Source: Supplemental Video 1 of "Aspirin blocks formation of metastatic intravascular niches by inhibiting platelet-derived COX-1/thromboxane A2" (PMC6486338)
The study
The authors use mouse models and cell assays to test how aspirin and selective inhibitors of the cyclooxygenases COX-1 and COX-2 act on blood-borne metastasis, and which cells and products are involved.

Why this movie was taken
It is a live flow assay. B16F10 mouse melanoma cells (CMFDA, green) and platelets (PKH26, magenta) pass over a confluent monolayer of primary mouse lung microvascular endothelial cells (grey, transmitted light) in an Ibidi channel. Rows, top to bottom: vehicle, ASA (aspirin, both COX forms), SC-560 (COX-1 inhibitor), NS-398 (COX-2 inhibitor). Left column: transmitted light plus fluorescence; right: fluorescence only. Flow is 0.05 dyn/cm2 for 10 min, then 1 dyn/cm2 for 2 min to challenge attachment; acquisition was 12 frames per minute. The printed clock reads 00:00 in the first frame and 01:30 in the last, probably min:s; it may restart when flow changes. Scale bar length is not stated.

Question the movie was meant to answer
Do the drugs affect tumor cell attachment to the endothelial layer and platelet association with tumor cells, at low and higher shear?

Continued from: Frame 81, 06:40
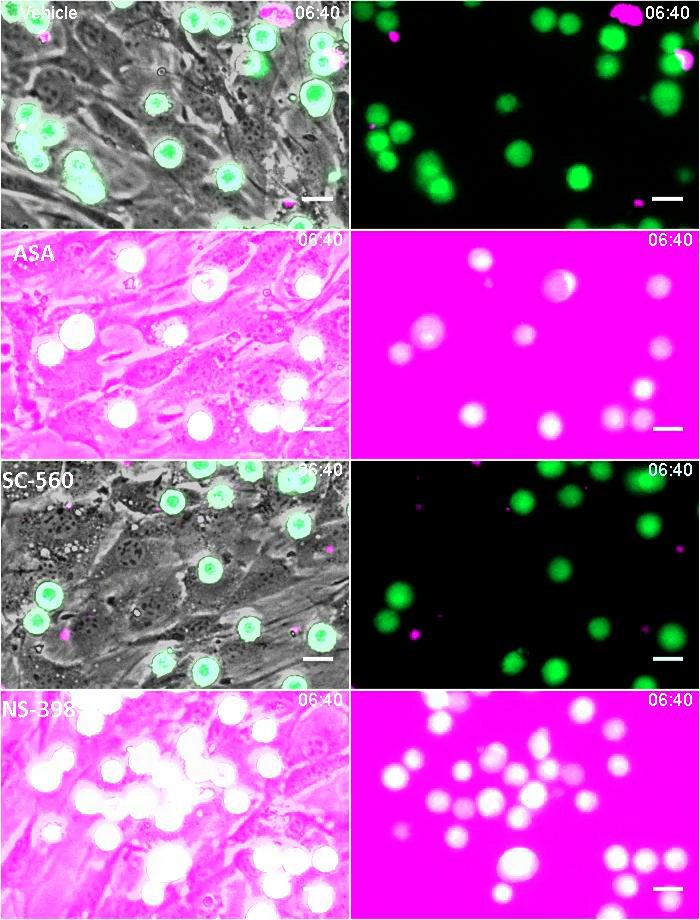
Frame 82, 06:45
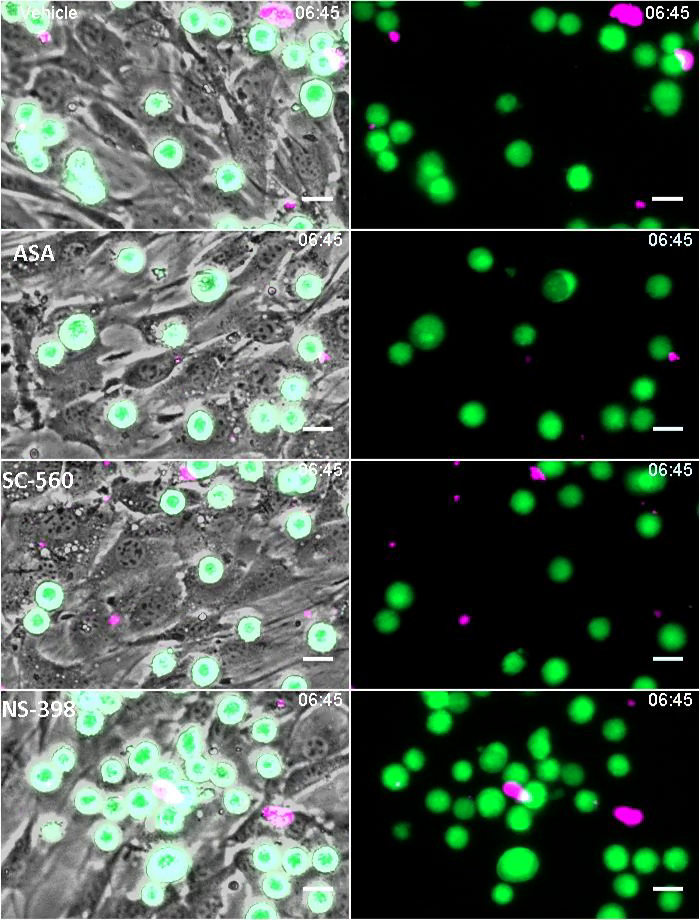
Platelets under COX-1 inhibition still reach the monolayer in numbers, but under SC-560 most of them keep travelling. The SC-560 clump that was near the upstream tumor cell pair has moved on past it, and two small platelets appear to advance about as far in the same direction, which suggests near-wall rolling or drifting. A larger clump is now against a bound tumor cell at the upper edge; at one frame, this is contact rather than anchoring.

With the glare cleared, aspirin's clump is still beside its downstream tumor cell, supporting my revision that anchoring there is reduced rather than abolished. Vehicle clumps hold, and both NS-398 clumps reappear in place, one against tumor cells and one on endothelium.

Vehicle's sliding newcomer leaves the large bound cell and now lies next to the downstream tumor cells that carry a platelet clump. Its signals now nearly coincide, so it has probably slowed, but capture is unproven. Established tumor cells hold in every condition.

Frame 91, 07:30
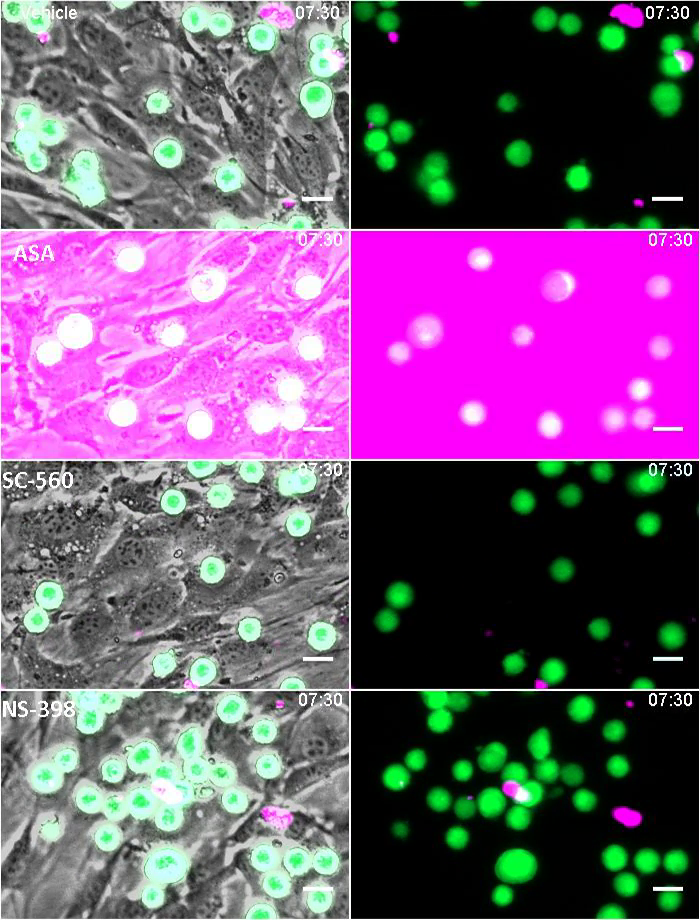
Platelets near the wall are slowing without stopping when COX-1 is blocked, while tumor cell attachment has reached a plateau. Under aspirin, two platelets creep past bound tumor cells. The one skirting the large resident takes ever shorter steps, from about one tumor cell diameter per five seconds at 07:05 to about a third at 07:25; the other drops once to about half a diameter by 07:15 and then stays steady. Short-lived bonds or slower flow beside a tumor cell could cause this, whereas a dip in flow across the field should have slowed both alike. Aspirin's anchored clump stays against its tumor cell through 07:25, as do two faint platelet signals on endothelium, until glare hides them.

SC-560's upper clump never anchored: it moves off by 06:50 and is gone by 07:10. Small platelets also pass through, one pausing near a bound cell at 07:20 before disappearing. Another clump, slowing along the lower edge, reaches a bound cell at 07:30, so its hold is untested.

Vehicle and NS-398 clumps stay fixed. Vehicle's sliding newcomer has left, so contact with platelet-carrying cells did not capture it. Established tumor cells hold everywhere, and no clear new capture appears, nor any mass detachment.

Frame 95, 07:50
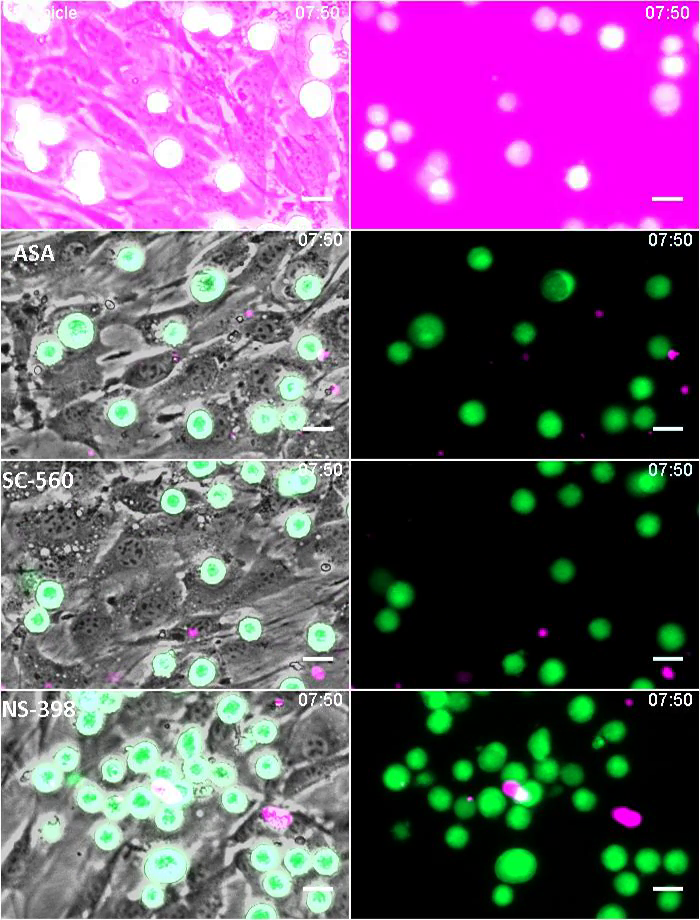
Platelets under COX-1 inhibition are held back at bound tumor cells, then carried on. Under aspirin, one platelet skirts the central tumor cell, already moving faster than at 07:25 and lengthening its steps through 07:50. The other creeps past a downstream tumor cell at about half a cell diameter per five seconds until 07:40, then jumps forward. Their speeds recover at different times, which again argues against a change in flow across the field. Short-lived bonds could explain the pauses, but so could slower flow around a tumor cell. Aspirin's anchored clump still holds its tumor cell, and faint platelet signals stay on endothelium.

SC-560's untested lower-edge clump did not anchor: it moves past the bound cell and speeds up by 07:50, while a newly entered platelet advances steadily behind. Vehicle clumps stay fixed until glare hides them at 07:50, and NS-398's remain in place.

Established tumor cells hold throughout. A faint CMFDA-positive object beside SC-560's upstream pair and small irregular ones in NS-398 may be passing cells or fragments; none is proven captured.

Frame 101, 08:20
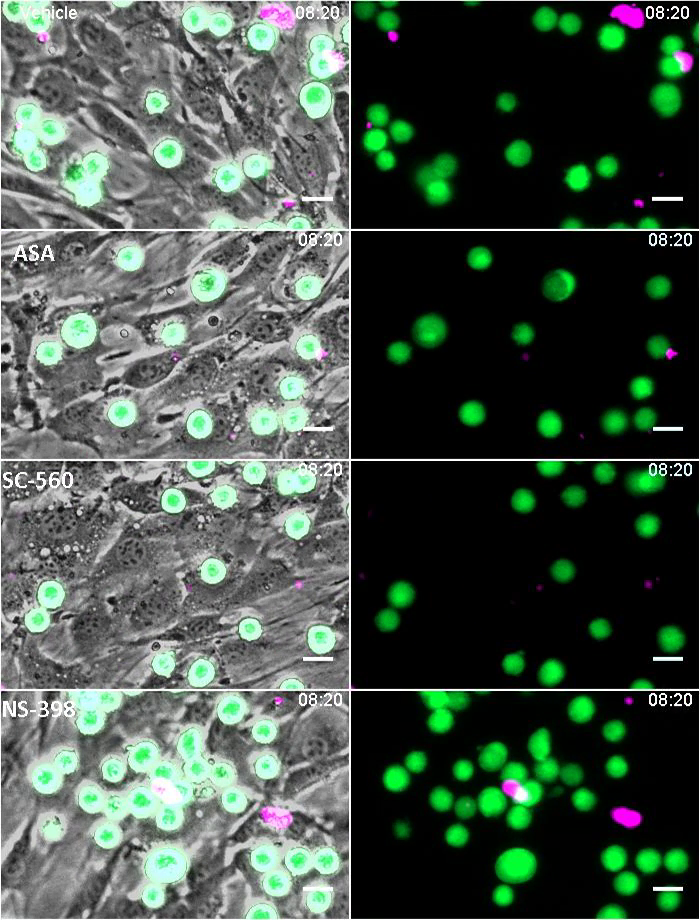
Passing tumor cells still meet bound ones without immediately forming firm bonds. In vehicle, one slides into the downstream cluster between 07:55 and 08:00. By 08:10 a tumor cell touches a bound one farther downstream, then works round its side by 08:15 and lies on its downstream edge at 08:20, taking shorter steps. It is probably slowing through short-lived bonds, but its capture is unproven; glare at 08:05 leaves it uncertain whether this is the same cell.

Under SC-560, a platelet passes beside the central tumor cell at almost constant speed from 08:05 to 08:20, so the holding back I described at 07:50 is not general. Aspirin's passing platelets leave by 08:05, while its tumor-associated clump stays. Vehicle is not uniformly adhesive either: a small platelet apparently passes a bound tumor cell at 08:15 and moves on, although anchored clumps persist there and in NS-398.

The faint CMFDA-positive objects in SC-560 and NS-398 were mostly transient. Established tumor cells hold throughout.

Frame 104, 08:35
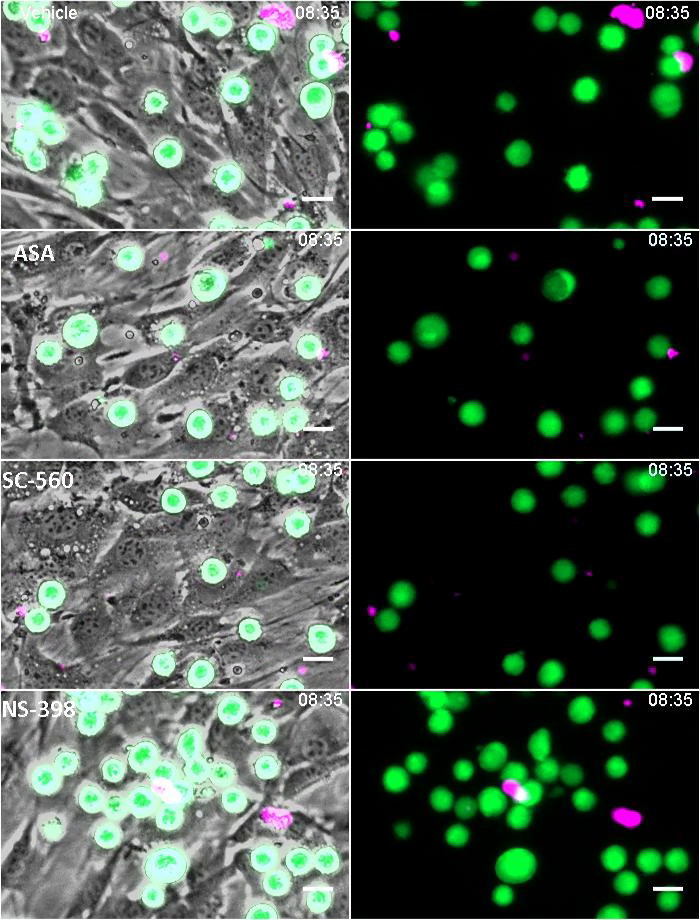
Tumor cell arrest is still possible on bare endothelium, while contact with a bound neighbour again fails to ensure it. In vehicle, the cell that had worked round a bound cell moves clear by 08:25 and is gone by 08:30, so its slowing was temporary and capture failed. Another vehicle cell, sliding in at 08:25, reaches a spot with no visible platelet or touching neighbour by 08:30 and still holds at 08:35, perhaps through direct bonds with endothelium. A newcomer overlaps the upstream cluster at 08:35, untested.

Under aspirin, a small CMFDA-positive object, probably a fragment or small cell, crosses at nearly constant speed; the platelet that entered beside it falls behind, probably travelling nearer the wall rather than attached to it. A clump under SC-560 reaches the upstream tumor cell pair and barely moves between 08:30 and 08:35, so short-lived holding occurs there too, while another platelet drifts past the central cell. Anchored clumps in vehicle, aspirin and NS-398 persist, as do other established tumor cells.

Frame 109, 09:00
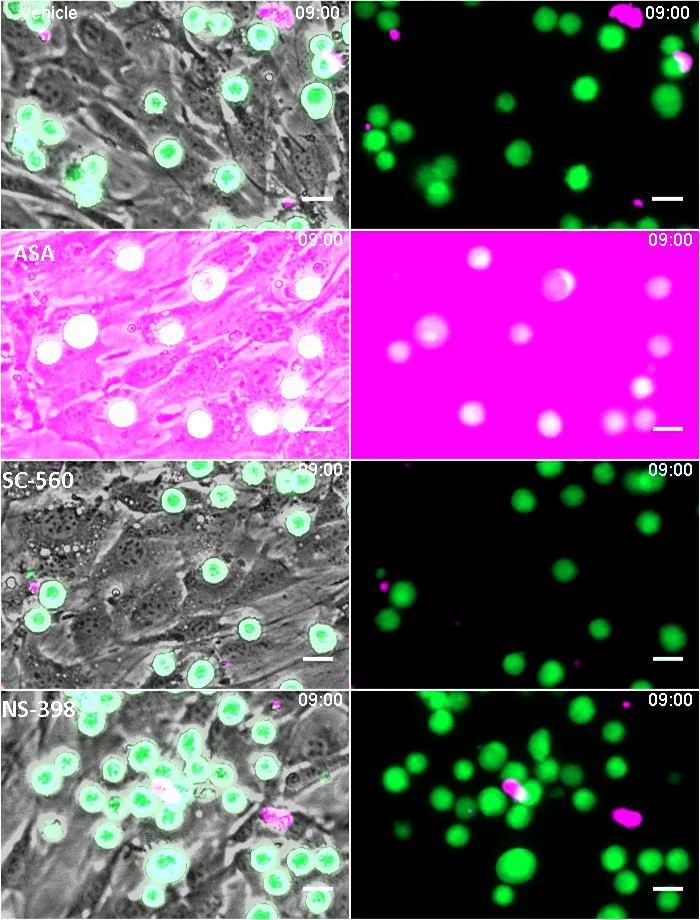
Attached cells remain firmly bound while passing tumor cells are still rejected, and a platelet clump under SC-560 is now held back far longer than most. That clump creeps round the upstream side of the tumor cell pair from 08:35 to 09:00 in tiny steps, while other SC-560 platelets sweep past. Bonds that break and reform on the tumor cell could explain this, but so could slow flow on its upstream face.

Vehicle's newcomer at the upstream cluster leaves by 08:40. Another tumor cell, apparently the same one from 08:45, slides along the lower edge, slows beside an anchored platelet clump at 08:55 and is gone by 09:00, so platelet proximity did not capture it. The cell that arrested on bare endothelium still holds, strengthening the case for direct binding.

Under aspirin, a tumor cell passes without stopping and several platelets drift through, but the tumor-associated clump and two faint platelet signals stay until glare hides them. NS-398 is essentially unchanged.

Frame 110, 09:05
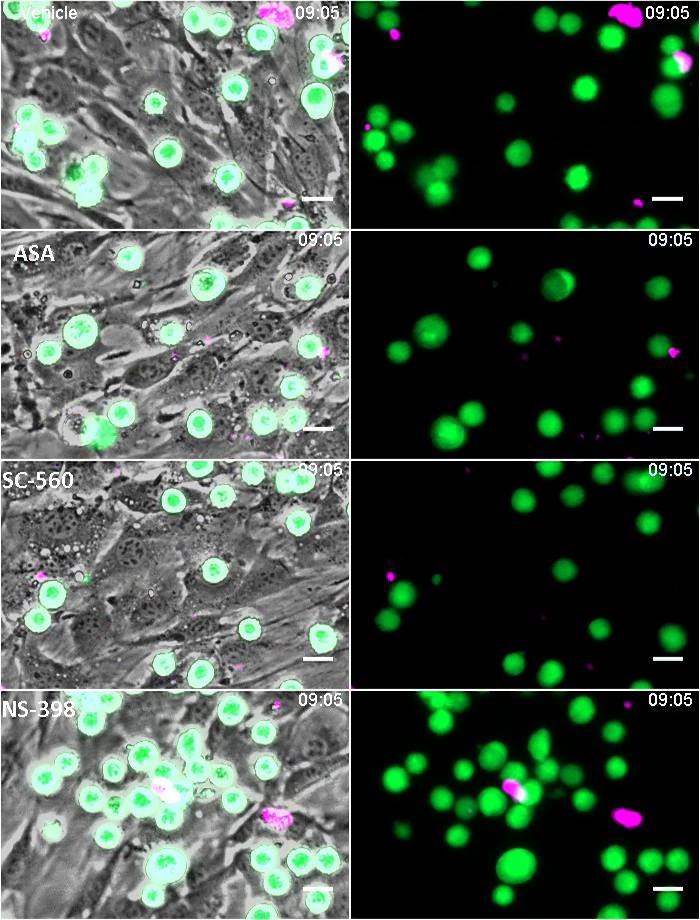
A platelet clump under SC-560 is still held back near a tumor cell but not anchored. It shifts round the upstream shoulder of the upstream pair, while a small CMFDA-positive object that was beside it, probably a fragment or small cell, travels several times farther downstream in the same five seconds. Short-lived bonds could slow the clump, but so could sluggish flow in front of the tumor cell.

Under aspirin, a large tumor cell has reached a bound neighbour near the lower edge. Its fluorescence lies downstream of its transmitted-light outline, so it was probably still sliding between exposures, and capture is unproven. With the glare cleared, the tumor-associated platelet clump is still in place, as are two faint platelet signals on the endothelium, again showing that some platelet adhesion survives COX-1 inhibition.

Established tumor cells hold in all conditions, and vehicle and NS-398 are essentially unchanged, with their platelet clumps still anchored. Nothing yet suggests the higher-shear challenge has begun.

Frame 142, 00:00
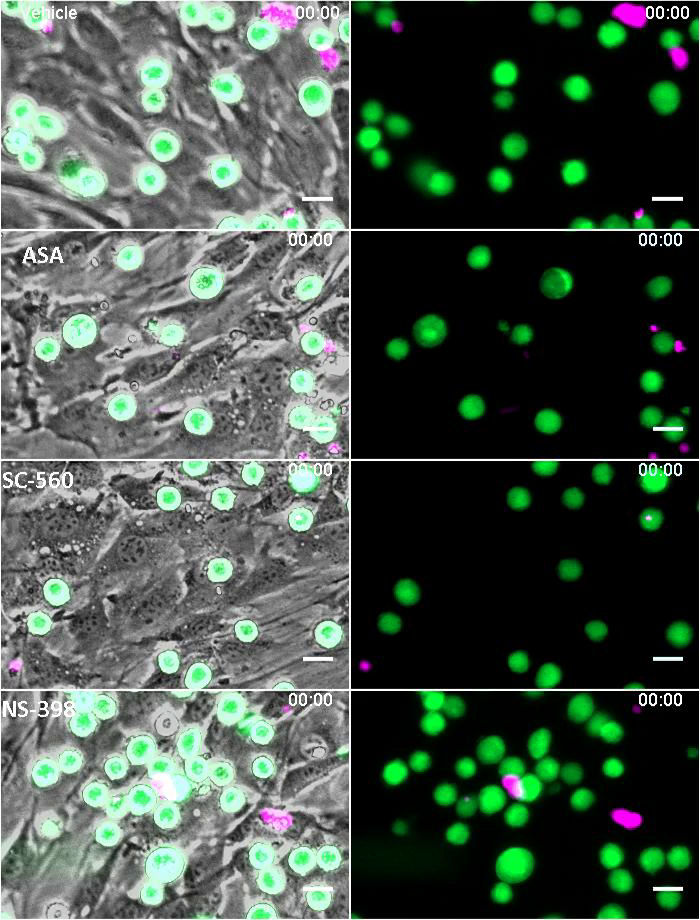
The adherent tumor cells now enter the higher-shear challenge: the clock restarts as wall shear is set to rise twentyfold, to 1 dyn/cm2, so the same bonds will bear much more drag. This is a baseline, since how long the new flow has acted and how long the recording paused are unclear. Low shear had already cleared the doubtful contacts: SC-560's clump slips off the upstream pair after 09:05 and more than doubles its speed once past it, reaching the downstream side by 09:30, and aspirin's large sliding cell is at the downstream edge by 09:10, so it was never captured.

Most bound tumor cells persist in all four conditions. In vehicle, however, one of the two downstream tumor cells against the platelet clump is missing, while the clump and the other cell remain; the loss happened between 10:00 and the restart. Vehicle also has an extra cell above its small central resident and two where one sat before, and its small lower-edge clump now overlaps a tumor cell. Aspirin's cells on the downstream side have rearranged.

Aspirin's tumor-associated clump remains, with more platelets nearby. A platelet signal overlaps a bound SC-560 tumor cell, untested, and another is new on endothelium. Both large NS-398 clumps hold.

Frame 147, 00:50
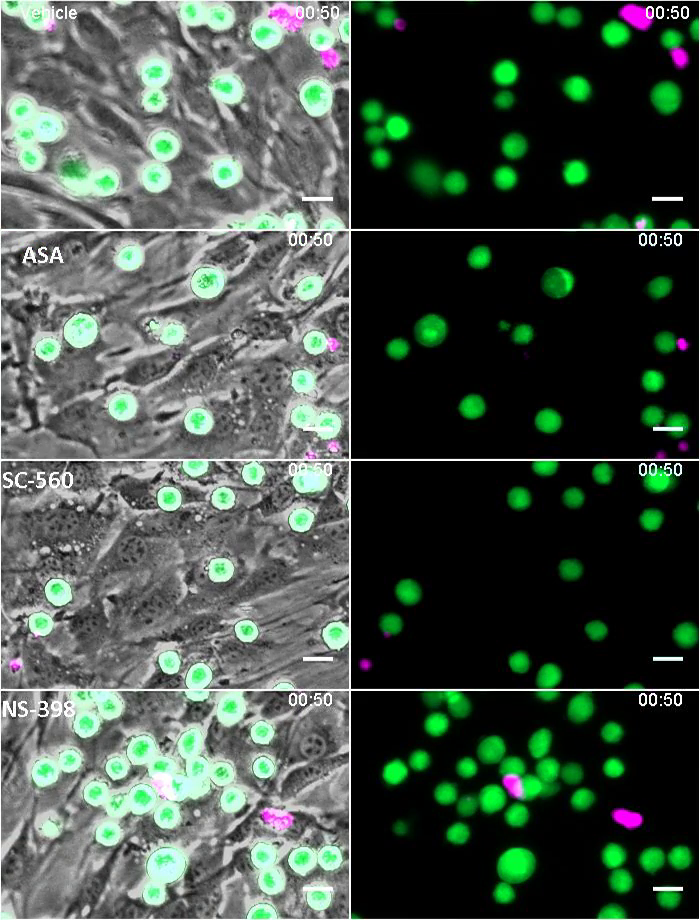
The higher shear seems to have removed what was loosely held within the first ten seconds, leaving bonds that then carry the extra drag for at least 40 seconds. By 00:10, small unlabelled cells have cleared from aspirin and NS-398, along with CMFDA-positive fragments and some platelets. SC-560's platelet on a tumor cell has also gone, so it was not firmly held.

Most established tumor cells hold in every condition, drug-treated ones included, so bonds already formed look much less sensitive to COX inhibition than platelet anchoring did. Vehicle's upstream cluster rearranges and a cell in its lower pair slides downstream before stopping. Beside NS-398's central clump, the bright cell stays but looks dimmer while CMFDA-positive material appears on its downstream side, probably a stacked cell slipping about one radius. These cells were probably held partly by neighbours rather than endothelium.

Large anchored clumps persist in vehicle and NS-398. Vehicle's smaller ones vary: the lower-edge clump shifts farther onto a tumor cell and then stays, while the faint signal in the upstream cluster disappears. Aspirin's tumor-associated clump survives, though a nearby platelet leaves. SC-560 keeps one platelet signal on endothelium and a small one beside its upstream pair, showing that some COX-1-independent adhesion withstands this shear.

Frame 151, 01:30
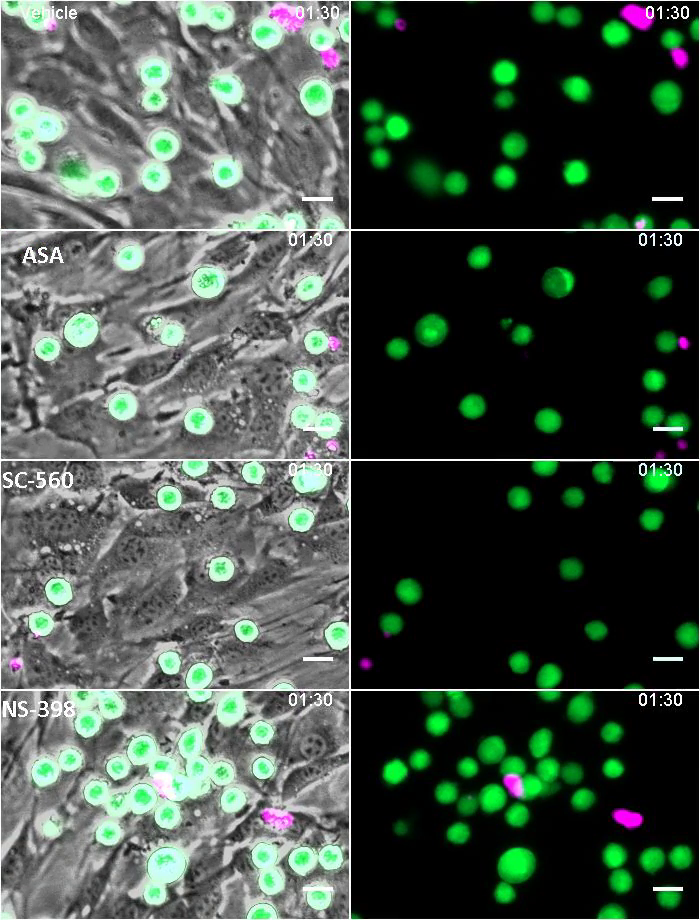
The bonds that survived the first seconds of higher shear now hold without visible loss: in all four conditions the tumor cells keep their places through 01:30, apparently balancing the added drag. Most are still round, so they resist flow without obvious spreading. No new arrests appear.

Platelets that remain are equally stable, including the vehicle and NS-398 clumps, aspirin's tumor-associated clump and SC-560's platelet on endothelium. At 01:20 glare hides aspirin's platelets, but they are in place again afterward. COX-1 inhibition therefore leaves few anchored platelets, but those few are shear-resistant.

The fields end with about a dozen tumor cells each under aspirin and SC-560, over twenty in vehicle and more than thirty under NS-398. I earlier placed the drug contrast mainly in platelet anchoring; tumor cell accumulation differs too, while retention looks similar. This fits COX-1 supporting the formation of attachments more than their strength, but single fields with unequal starting numbers cannot establish it, nor show that platelets mediate it.

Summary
Melanoma cells stay on lung endothelium when adhesive bonds form quickly enough and outlast drag. From other work, platelets can link to tumor cells (PMC3296185) and COX-1-derived thromboxane recruits more platelets, while endothelial prostacyclin restrains them, much of it from COX-1 in mouse arteries (PMC6791564). At low shear, tumor cells accumulated mostly over the first five to six minutes: vehicle and NS-398 (COX-2 inhibited) filled early, while aspirin and SC-560 (COX-1 inhibited) gained fewer. By about 06:10 accumulation had nearly levelled off. Many passing cells touched bound neighbours or platelets and still left, whereas others arrested with no visible platelet.

Large platelet clumps anchored in vehicle and NS-398, and the largest spread over roughly a quarter to a third more area during low shear. Under SC-560 most platelets crept or drifted onward, although more moving platelets were seen there than in any other field. Aspirin's moved on too, except for a tumor-associated clump that held, without enlarging, from about 06:00 and a few faint signals on endothelium. After the clock restarted for the higher-shear phase, loose cells and fragments cleared within ten seconds and a few clusters rearranged. Most attached tumor cells and the remaining anchored platelets then held to the end at 02:00 in every condition.

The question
The movie answers partly. COX-1 inhibition, by aspirin or SC-560, goes with fewer attached tumor cells and less stable platelet association at low shear; COX-2 inhibition does not reduce either. Frames 04:05, 06:40 and 08:35 show the tumor cell difference, while 04:05 and 08:35 show the platelets, which glare hides in two conditions at 06:40. By the end of low shear the fields had gained roughly 11 tumor cells each under aspirin and SC-560, 18 in vehicle and 30 under NS-398, and most were still there at 02:00. Retention at higher shear looks similar, so the drugs seem to affect forming attachments more than keeping them. There is one small field per condition, starting numbers differ, and fewer cells passed over the aspirin and SC-560 fields in the first three minutes, so unequal delivery could explain part of the difference. This is suggestive, and it does not show that platelets cause the attachment.

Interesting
Under NS-398 a tumor cell stopped against an anchored platelet clump at 02:05 and never left, and a dense group built around it by 04:05, exceeding vehicle. Vehicle cells also held against one clump from 00:45 and 02:35. Platelets may bridge cells to the wall, but three NS-398 cells touched another large clump and left, and bound cells may simply trap followers. Clustering is clear, but a drug effect is uncertain. Replicate fields, platelet-free flow and measured thromboxane and prostacyclin would separate these.

In vehicle, one of two tumor cells had vanished by the clock restart while its platelet clump stayed. The tumor cell–platelet link may be weaker there than the platelet–endothelium link. My confidence is low: it is one event, unseen during the recording gap. Continuous imaging through a shear ramp, with integrin or P-selectin blockade, would test it.

Attached tumor cells withstood the higher shear while mostly round, and one arrested at 08:30 without visible platelets. Bonds may strengthen before spreading, and direct endothelial adhesion may suffice. I am fairly sure of the retention, less of the mechanism, since small platelets could be missed. Platelet depletion, endothelial adhesion-molecule blockade and detachment tests at graded contact times would help.

